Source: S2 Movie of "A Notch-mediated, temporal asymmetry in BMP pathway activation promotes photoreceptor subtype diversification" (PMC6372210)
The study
The authors ask how photoreceptor subtypes arise in the zebrafish pineal gland, and test the roles of Notch and BMP signalling and of timing. The pineal contains mainly photoreceptors and projection neurons.

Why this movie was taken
It belongs to the lineage tracing of pineal cells in living Tg(aanat2:GFP) embryos, apparently wild type (the caption does not give the genotype). Histone2B:RFP, from mRNA injected at the one-cell stage, labels nuclei (gray). The GFP photoreceptor marker is not mentioned in the movie's caption. Black dots mark the manually tracked cell or cells. Single panel, confocal. Each frame is one plane chosen from a 50 or 60 µm z-stack, so the plane may change between frames. Embryos were mounted at 14 hpf and imaging started at about 15 hpf; stacks were taken every 8 min for the first 16 h, then every 15 min. No clock or scale bar is visible in the frames supplied; exact start, end and pixel size are not stated.

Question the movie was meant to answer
What does the marked cell do over time, and where do it and any descendants go?

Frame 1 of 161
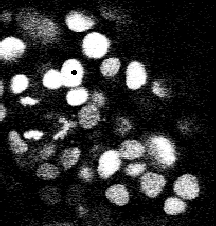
The pineal primordium at about 15 hpf is a small patch of dorsal forebrain neuroepithelium whose progenitors will give rise mainly to photoreceptors, which sense light and secrete melatonin, and projection neurons, which carry the signal into the brain. In zebrafish generally, such progenitors divide while signals such as Notch and BMP influence whether daughters stay progenitors or differentiate, and as which type. aanat2, a melatonin-synthesis gene, normally turns on later, around the end of the first day, so following a cell from here can link its division history to its fate. Histone2B:RFP makes this possible by staying on chromatin through mitosis and passing to both daughters.

The marked cell is in interphase: its nucleus is a single smooth oval, closely apposed to a neighbour, although saturated signal hides its chromatin texture. The surrounding tissue is probably proliferating, since several nearby cells hold compact, bar-like or irregular chromatin that resembles mitotic chromosomes, though flattened or dying nuclei could look similar in one plane. Label strength varies widely between nuclei, probably from uneven inheritance of the injected mRNA and from depth, so it is no guide to identity. Nothing here yet shows the marked cell's fate.

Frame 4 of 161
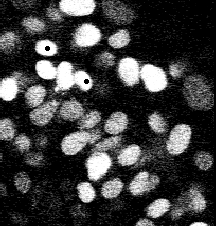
The marked progenitor has divided, and its two daughters are re-forming interphase nuclei. One frame after the smooth oval, its chromatin was lumpy and ragged-edged, as expected when chromosomes condense and the nuclear envelope breaks down. By the next, two small, compact chromatin masses had separated. Both have since enlarged and rounded, as decondensing chromatin would. At 8 min per stack, this took about 24 min, so the earlier "interphase" cell was probably in late G2 or early prophase.

The sisters did not stay together: unmarked nuclei now lie between them. Spindle elongation could start the separation, but crowding and nuclear movement in the neuroepithelium probably add to it. In the zebrafish neural keel and rod, some divisions place sisters on opposite sides of the midline; this could be one, but no midline is visible here. The daughters' similar size and marker brightness say nothing about whether their fates will match.

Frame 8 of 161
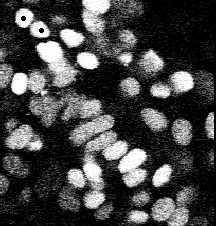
The separation of the sister cells was temporary: over about 32 min their nuclei came back together and now almost touch, both in interphase with no sign of another division. Their spacing fell by less than a tenth in the first 16 min, then halved over the last two intervals. Both were displaced the same way, but the trailing daughter travelled farther and passed the bright unmarked nuclei that had lain between them. Much of the surroundings changed in the last interval, so tissue shift or a new plane may add to the final step; the step before it took place among recognisable neighbours.

The trailing nucleus was stretched roughly along its path midway and is rounder now, as if it had squeezed between neighbours. Interkinetic nuclear migration, which in neuroepithelia carries nuclei away from the apical surface after mitosis, or local cell rearrangement could do this; without membranes or an apical marker I cannot choose. A nucleus beside the leading daughter was briefly ragged, probably another mitosis. The reunion weakens my earlier suggestion of a midline-crossing division that left the sisters on opposite sides. Their closeness does not reveal their fates.

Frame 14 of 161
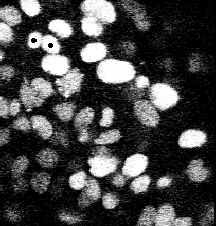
The sister cells are staying in interphase and moving as a pair. Through about 48 min their nuclei remain close or touching and rounded, with neither condensing, so neither has visibly re-entered mitosis about 90 min after the division. That fits either continued cycling or cell-cycle exit, since interphase nuclei alone cannot separate the two.

The pair shifted along with the bright nuclei beside it and farther than several nuclei deeper in the patch, suggesting local tissue movement as the primordium reshapes, plus some drift. The line joining the sisters also tilted one way and then partly back, probably passive jostling. Their continued contact strengthens the view that they reunited rather than being sorted to opposite sides, though whether adhesion or simple crowding holds them is unknown.

The row of flattened parallel nuclei, packed as in pseudostratified epithelium, has broken up; real rearrangement is possible, but a change of plane could look the same. Fate remains unresolved.

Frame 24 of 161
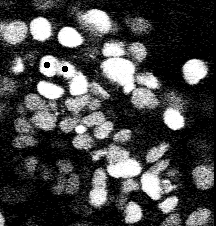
The sister cells remain an interphase pair over about 80 min, now nearly three hours after their division. Their nuclei stay touching or nearly so, with no chromosome condensation; one time point is blank, but no extra nuclei follow it. This does not show cell-cycle exit, because neural progenitors at comparable stages commonly cycle for longer than this.

The line joining the sisters swung through about 65° within the first 16 min and returned close to its starting tilt by the end. Crowding by neighbours probably tilts them reversibly, although different planes could exaggerate the turn. That contact survives this jostling supports a local pair, with adhesion still unproven. The pair's net shift is shared by adjacent nuclei, so tissue movement or drift can explain much of it.

The large bright neighbour next to the pair resolved within 16 min into two bright nuclei that persist. Two bright nuclei already lay side by side there shortly before they merged into one profile, and no mitotic figure appeared as they came apart, so two cells overlapping and sliding apart fits better than a division. The sisters' fates remain unresolved.

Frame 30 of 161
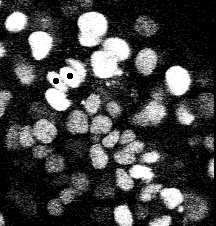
The sister cells are still an interphase pair, about three and a half hours after their division, while a neighbouring cell is being rearranged around them. Neither sister's nucleus has condensed or split, so there is still no second mitosis. Farther off, another cell midway shows two parallel chromatin bars, as in anaphase, so division continues in the vicinity.

Over these 48 min, the nearer of the two bright neighbours moved from beneath one sister up along its outer flank. Its nucleus narrowed, became strip-like, and now curves against that sister. The strip could suggest a metaphase plate, but no separating chromatin followed, so an interphase nucleus deformed by squeezing between cells fits better. The other bright neighbour now presses on the opposite sister, whose nuclear profile has shrunk, through compression or because the plane cuts it off-centre.

The two bright neighbours, which lay close together at the start, are now on either side of the pair. They have been parted while the marked pair held together, so crowding alone looks a less complete explanation for the pair's contact. Adhesion remains a guess, as does fate.

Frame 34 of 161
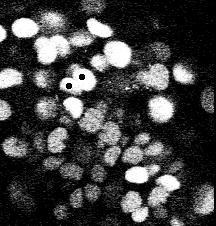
Cells around the marked pair are dividing, while the two sisters stay in interphase, now about four hours after their own mitosis. A large neighbour's smooth nucleus became ragged as its chromosomes condensed; 8 min later two chromatin masses were separating. A second nearby cell followed one frame behind and a third divided deeper in the patch, each leaving two compact masses that enlarged as daughter nuclei re-formed. The rapid sequence suggests locally active proliferation, but three mitoses don't establish synchrony, and the large dividing nuclei could belong to overlying tissue rather than the pineal.

Since recording could capture these mitoses, a missed second division of the sisters looks unlikely. They may be in a longer cycle or have left it; their fate remains open. The smaller sister's profile expanded, shrank and partly recovered, favouring reversible squeezing or a shifting section over lasting shrinkage. The curved strip-like neighbour faded from the outer flank without visible chromosome separation, probably leaving the plane, while the sisters stayed in contact.

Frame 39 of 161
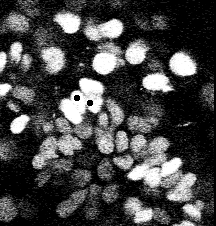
The sister cells remain an interphase pair more than four and a half hours after their division, and two bright neighbours now hem them in. Neither sister's nucleus condensed or split over these 40 min, so either a long cycle or cell-cycle exit still fits.

The pair turned within the first 8 min, reversing its tilt, and then stayed close, with only a thin gap at times. Meanwhile a nucleus partly hidden behind the sisters brightened on their outer flank, and the neighbour on the opposite side came to press against them. The outer one could be the strip-like cell returning to the plane, which would make its parting from the other neighbour less telling against crowding than I suggested. Shared ancestry of all four is possible, but saturated label cannot show it.

In the last interval nearly all the surrounding nuclei changed at once, while the four-cell group persisted. A new plane or embryo shift explains this better than migration, so the crowded small nuclei deeper in the patch don't demonstrate proliferation.

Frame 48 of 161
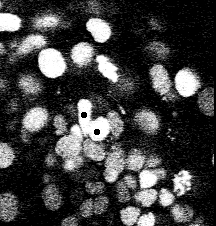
The sister cells are still touching in interphase about six hours after their division, although the four-cell cluster around them has broken up in this plane. Both bright neighbours' profiles shrank around midway, the outer one last seen wedged against the sisters' outer ends, and then disappeared without a visible mitotic figure. By the last frame a small bright profile is returning beside the tip of one sister, so they probably slipped to another depth. The plane is chosen to show the marked cells, so this doesn't prove migration, but it weakens my suggestion of a lasting group of four relatives. One sister's bright profile shrank for a single stack while the four were packed together, so its identity there rests on the tracking.

The sisters' nuclei now differ in shape. One has become a narrow rod, while the other grew rounder and broader in the last few frames. Squeezing or the angle of section could explain this; rounding might also precede mitosis, but its smooth outline gives no sign of condensation.

Proliferation continues around them. In the last 8 min a large, smooth neighbouring nucleus was replaced by a ragged chromatin bar, probably a mitotic plate, and deeper in the patch another cell shows clumped chromatin resembling prophase or prometaphase.

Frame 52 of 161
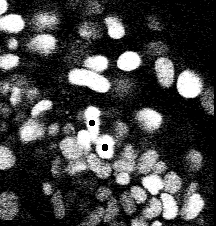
Cells around the sisters are completing mitosis, while the marked pair stays in interphase about six and a half hours after its own division. The ragged bar was a metaphase plate: 8 min later its chromatin had split into two compact masses, which then enlarged and rounded as daughter nuclei. The clumped chromatin deeper in the patch gave two parallel bars in the same interval, consistent with anaphase or telophase.

A large, bright neighbour behaved differently. Its smooth oval nucleus lengthened, tapered to a point and became a bent rod extending toward the space above the pair. Without condensation or splitting, this suggests a nucleus squeezed through tissue by a migrating cell, though a changing section could contribute.

The rounder sister became oval again, weakening the idea that it was preparing to divide. It slid toward the far end of its rod-shaped sister, loosening their contact. A bright neighbour re-emerged beside the rod, so the earlier loss of both neighbours was probably partly a change of depth.

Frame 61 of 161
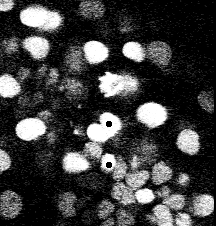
The sister cells' nuclei have parted, nearly eight hours after their division and without a second mitosis. The rod-shaped nucleus first drew in its tail, becoming pear-shaped and then rounder on the far side, so contact was lost about midway. The gap widened further in one step and then held. The other sister, its profile now smaller, lies against the crowded small nuclei deeper in the patch. The bright unmarked neighbour swelled and now presses on the first sister, though some of that growth could come from the section. This weakens lasting adhesion between the sisters, but without membranes I cannot tell whether the cells themselves have separated. Different positions may expose them to different signals; their fates remain unknown.

The bent-rod nucleus above them shortened, folded into a deeply cleft shape and then became ragged and spiky within 16 min, which suggests condensing chromosomes in prometaphase. If so, its earlier bending may have been at least partly a prelude to division, rather than just migration as I suggested. No chromatin has separated yet.

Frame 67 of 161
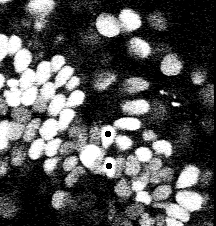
The sister cells remain undivided about eight and a half hours after their own mitosis, while the bright neighbour that pressed on one has moved toward the other. That neighbour's nucleus slid off the first sister about midway, and a bright nucleus, probably the same one, now lies beside the second. As it left, the sisters' gap narrowed, reopening slightly at the end without renewed contact. Local crowding therefore probably helped hold them apart. The first sister is now teardrop-shaped, tapering toward its sibling, as squeezing or a new section could produce.

The spiky nucleus was indeed in prometaphase: 8 min later its chromatin formed a slanted, plate-like bar, then split into two masses that enlarged as daughter nuclei re-formed.

The packed, aligned small nuclei near the sisters resemble neuroepithelium. They came into view in two abrupt steps, first dimly in the opening 8 min and then brightly in the last 8 min, when most surroundings were replaced. That indicates a deeper or shifted plane rather than growth. Fate remains unresolved.

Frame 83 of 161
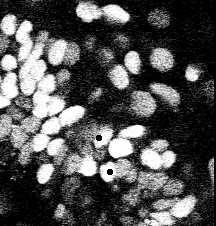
The sister cells remain undivided more than ten and a half hours after their mitosis, and they end only about a tenth farther apart than at the start of this interval. Neither nucleus condenses and no further descendants are marked, which makes cell-cycle exit more plausible, though a slow cycle could still explain it. By the nominal timing the embryo is near 26 hpf; aanat2 is first detected in the pineal at about 22 hpf in other work [PMC4009245], but nuclear label cannot show it.

The sisters first drew slightly closer, then their spacing jumped by about 40% in one 8-min step, fluctuated, and had largely closed again by the end. The jump coincided with replacement of many bright, aligned nuclei farther away, so a change of plane probably contributed. An unmarked nucleus on one flank broadened around then and now presses toward the gap, so wedging by a neighbour is also possible. Another bright neighbour stretched toward the first sister, then rounded up beside the second. An elongated nucleus that had curled over the first sister straightened again, as reversible deformation by crowding would produce.

Above the sisters, a large, faint nucleus gave way to two, perhaps by division, though overlapping nuclei sliding apart could look similar.

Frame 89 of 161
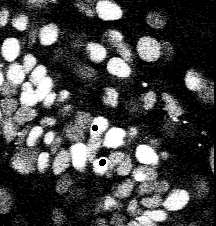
The sister cells stay in interphase about eleven and a half hours after their mitosis, while a much larger cell above them divides. That cell's smooth, round nucleus became clumped and ragged, as in prometaphase; 8 min later its chromatin had separated into two parallel bars, and these have since broadened as daughter nuclei re-form. The bars lay more than a nuclear diameter apart, implying a broad cell. With the nucleus's size and sparse surroundings, this suggests overlying epidermis or periderm, so it is weak evidence for proliferation in the pineal. Ragged chromatin also appeared briefly beside the first sister, but no daughters could be followed, so a second division is only possible.

The sisters' gap widened in the first 8 min, when most surrounding nuclei changed with the plane, then returned to about its earlier width. A dim, elongated nucleus now bridges the gap, consistent with cells packed between them. Prolonged interphase strengthens the case for cell-cycle exit without proving it or revealing fate.

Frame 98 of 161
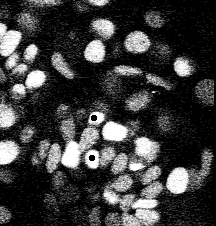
The sister cells remain undivided nearly thirteen hours after their mitosis, around 28 hpf by the nominal timing, and have settled apart with another cell between them. The gap fluctuated over these 72 min and ended slightly wider, while the dim nucleus bridging it became a distinct oval. That persistence supports an interposed cell over chance overlap. The first sister's nuclear profile shortened to a small oval late on, without condensation; a shifted section explains this better than true shrinkage.

Two bright neighbours kept their places, one beside each sister, although their nuclei stretched or became wedge-shaped and partly recovered. Local exchange of neighbours has therefore slowed, as might happen when cells settle into a compact organ. Broad dim patches alongside resolved into slender nuclei, probably overlapping cells separated by a new plane. Strip-like nuclei above the group, appearing late, could be flat covering cells cut edge-on. Cell-cycle exit gains support, but photoreceptor and projection-neuron fates remain indistinguishable here.

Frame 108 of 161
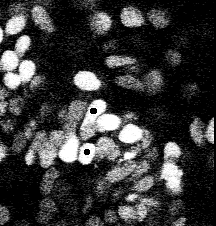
The sister cells remain undivided about fourteen hours after their mitosis, near 29 hpf by the nominal timing, and the group around them keeps its arrangement. Each sister still has its bright neighbour alongside, and their spacing barely changes over these 80 min. This strengthens the idea that local cell exchange has slowed, and the prolonged interphase further favours cell-cycle exit without proving it.

The first sister's small nuclear profile enlarged early, then lengthened into a smooth, slanted rod tapering toward its sibling. That recovery supports a shifted section over lasting shrinkage. The rod now overlaps the dim nucleus between the sisters, so some of its apparent length may belong to that neighbour. An elongating cell, perhaps a differentiating one, could also produce this shape, but the nuclei alone can't show it.

A bright, smooth nucleus appeared suddenly above the group and stayed, more likely a covering cell entering the plane than a new daughter. Neither sister's fate is revealed.

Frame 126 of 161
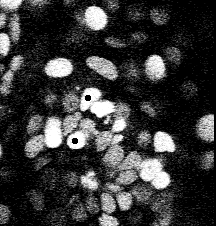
The sister cells still have not divided about 17 hours after their mitosis, near 32 hpf by the nominal timing, which further favours cell-cycle exit. Stacks became sparser near the end of this roughly three-hour interval, but a missed division is unlikely because no extra marked descendants follow.

The first sister's rod-like nucleus briefly lengthened, then drew back into a compact teardrop still tapering toward its sibling. As it shortened, a dim nucleus separated clearly from its tip, so the neighbour did supply some of the earlier apparent length. That reversal weakens lasting elongation as a sign of differentiation. Several distinct dim nuclei now lie between the sisters, so more than one cell probably keeps them apart. The second sister's nucleus was briefly pointed, then rounded without condensing.

The first sister keeps its bright neighbour, whereas the second sister's has pulled slightly away, so local rearrangement continues. Deeper, one nucleus became clumped, and small bright fragments lie between cells nearer the pair; mitosis and cell death respectively are possible, but neither is established.

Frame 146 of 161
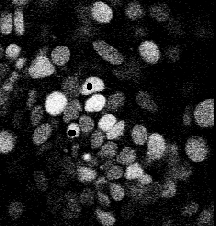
The sister cells are still single and in interphase about 22 hours after their mitosis, near 37 hpf by the nominal timing. Cell-cycle exit is now the likelier explanation, though a long arrest can't be excluded. Dim neighbours still lie between them, and their spacing grew only slightly.

The second sister's bright neighbour left its side: over the first two to three hours its elongated nucleus rounded up and moved level with the space between the sisters, then held there, so neighbour exchange continues slowly. The first sister keeps its bright companion; its nucleus was transiently notched and is now flattened against that cell, probably moulded by packing. The second sister's profile has shrunk while staying smooth, through an off-centre section or real compaction; an abrupt loss of saturation across all nuclei at the start exaggerates this.

Near the earlier clumped nucleus, a compact, intensely labelled body appeared within the first half hour and is still there about four and a half hours later, too long for mitotic chromatin. This favours a pyknotic remnant of a dying cell, although it may not derive from that nucleus. Fates remain unresolved.

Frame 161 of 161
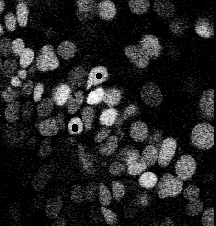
The marked progenitor's visible lineage ends with two cells: its daughters are still undivided nearly 26 hours after their mitosis, near 41 hpf by the nominal timing. This makes an early terminal division the likeliest reading, though a long arrest remains possible. The sisters end only slightly farther apart, a few nuclei from each other in the same cluster, with dim neighbours still between them.

The second sister's nucleus regained a broad, smooth oval midway, so its earlier shrinkage was probably off-centre sectioning rather than lasting compaction or death. The first sister's nucleus rounded, tapered away from its sibling, then in the last frames tapered toward it beside its bright companion. Such reversals suggest moulding by neighbours, with section changes contributing, rather than steady elongation.

The presumed pyknotic body vanished within 45 minutes, by clearance or by leaving the plane. Neither division history nor position identifies fate: photoreceptor or projection neuron, matched or different, requires a fate marker such as aanat2:GFP.

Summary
Pineal progenitors divide in the dorsal forebrain neuroepithelium, and their daughters may cycle again or exit and differentiate, mainly as photoreceptors or projection neurons. Here the marked progenitor divided within about 24 min of the start, near 15 hpf (times nominal, uncertain by about half an hour late on). Its daughters separated at once, came back together within about an hour, and stayed mostly in contact for some six hours while neighbours squeezed and tilted their nuclei. Nearby cells divided repeatedly, some perhaps in overlying tissue, but the sisters stayed in interphase. They lost contact about seven hours after their division, near 22 hpf. By about 13 hours, near 28 hpf, a dim neighbour lay distinctly between them, and more followed. Neighbour exchange then slowed, as might happen in a compacting organ, although the bright companion of one sister still left it between about 32 and 37 hpf. At about 41 hpf both cells remained undivided in the same cluster. Cell-cycle exit after this early division is likely but unproven.

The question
The movie answers what the marked cell did fairly clearly, and what its daughters became not at all; overall, the answer is partial. The progenitor divided once, between frames 1 and 4, and neither daughter divided again through frame 161. The daughters reunited by frame 8, were still paired at frame 30, loosened at frame 52, were apart from about frame 56, and had another cell between them by frame 98. They ended a few nuclei apart in one cluster. Selected planes make true travel and depth uncertain, because some jumps in spacing coincide with a change of plane, and identity rests on the manual tracking, especially while the sisters were packed among equally bright neighbours around frames 39–45. Nuclear label cannot distinguish photoreceptors from projection neurons, or matched from different fates; that needs aanat2:GFP or a projection-neuron marker.

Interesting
1. The sisters stayed in interphase for nearly 26 hours while neighbours divided. This could mean that some pineal cells are born by about 15 hpf, before exo-rhodopsin (from about 18 hpf) or aanat2 (about 22 hpf) is detected in the pineal [PMC4009245]. I am fairly confident there was no second division, less so of exit. An EdU pulse after 16 hpf or a FUCCI reporter, combined with fate markers, would test it.

2. The sisters separated, reunited, stayed together for hours, then parted, and other cells came to lie between them. Early contact could allow signalling between sisters, such as Notch. In the study's S1 movie, of a division giving two photoreceptors, the sisters instead stayed well apart for hours and ended side by side, so pineal sisters follow no single course. The nuclear sequence is well supported; membrane contact and signalling are guesses. Membrane label with a Notch reporter, and ablation of one sister, would test them.

3. A compact, intensely labelled body lasted about five hours, near 33–38 hpf, then vanished. It may be a dying cell, so death could help set cell numbers. Confidence is low, because its origin and tissue are uncertain. Live annexin V or caspase-3 staining with pineal markers would test it.

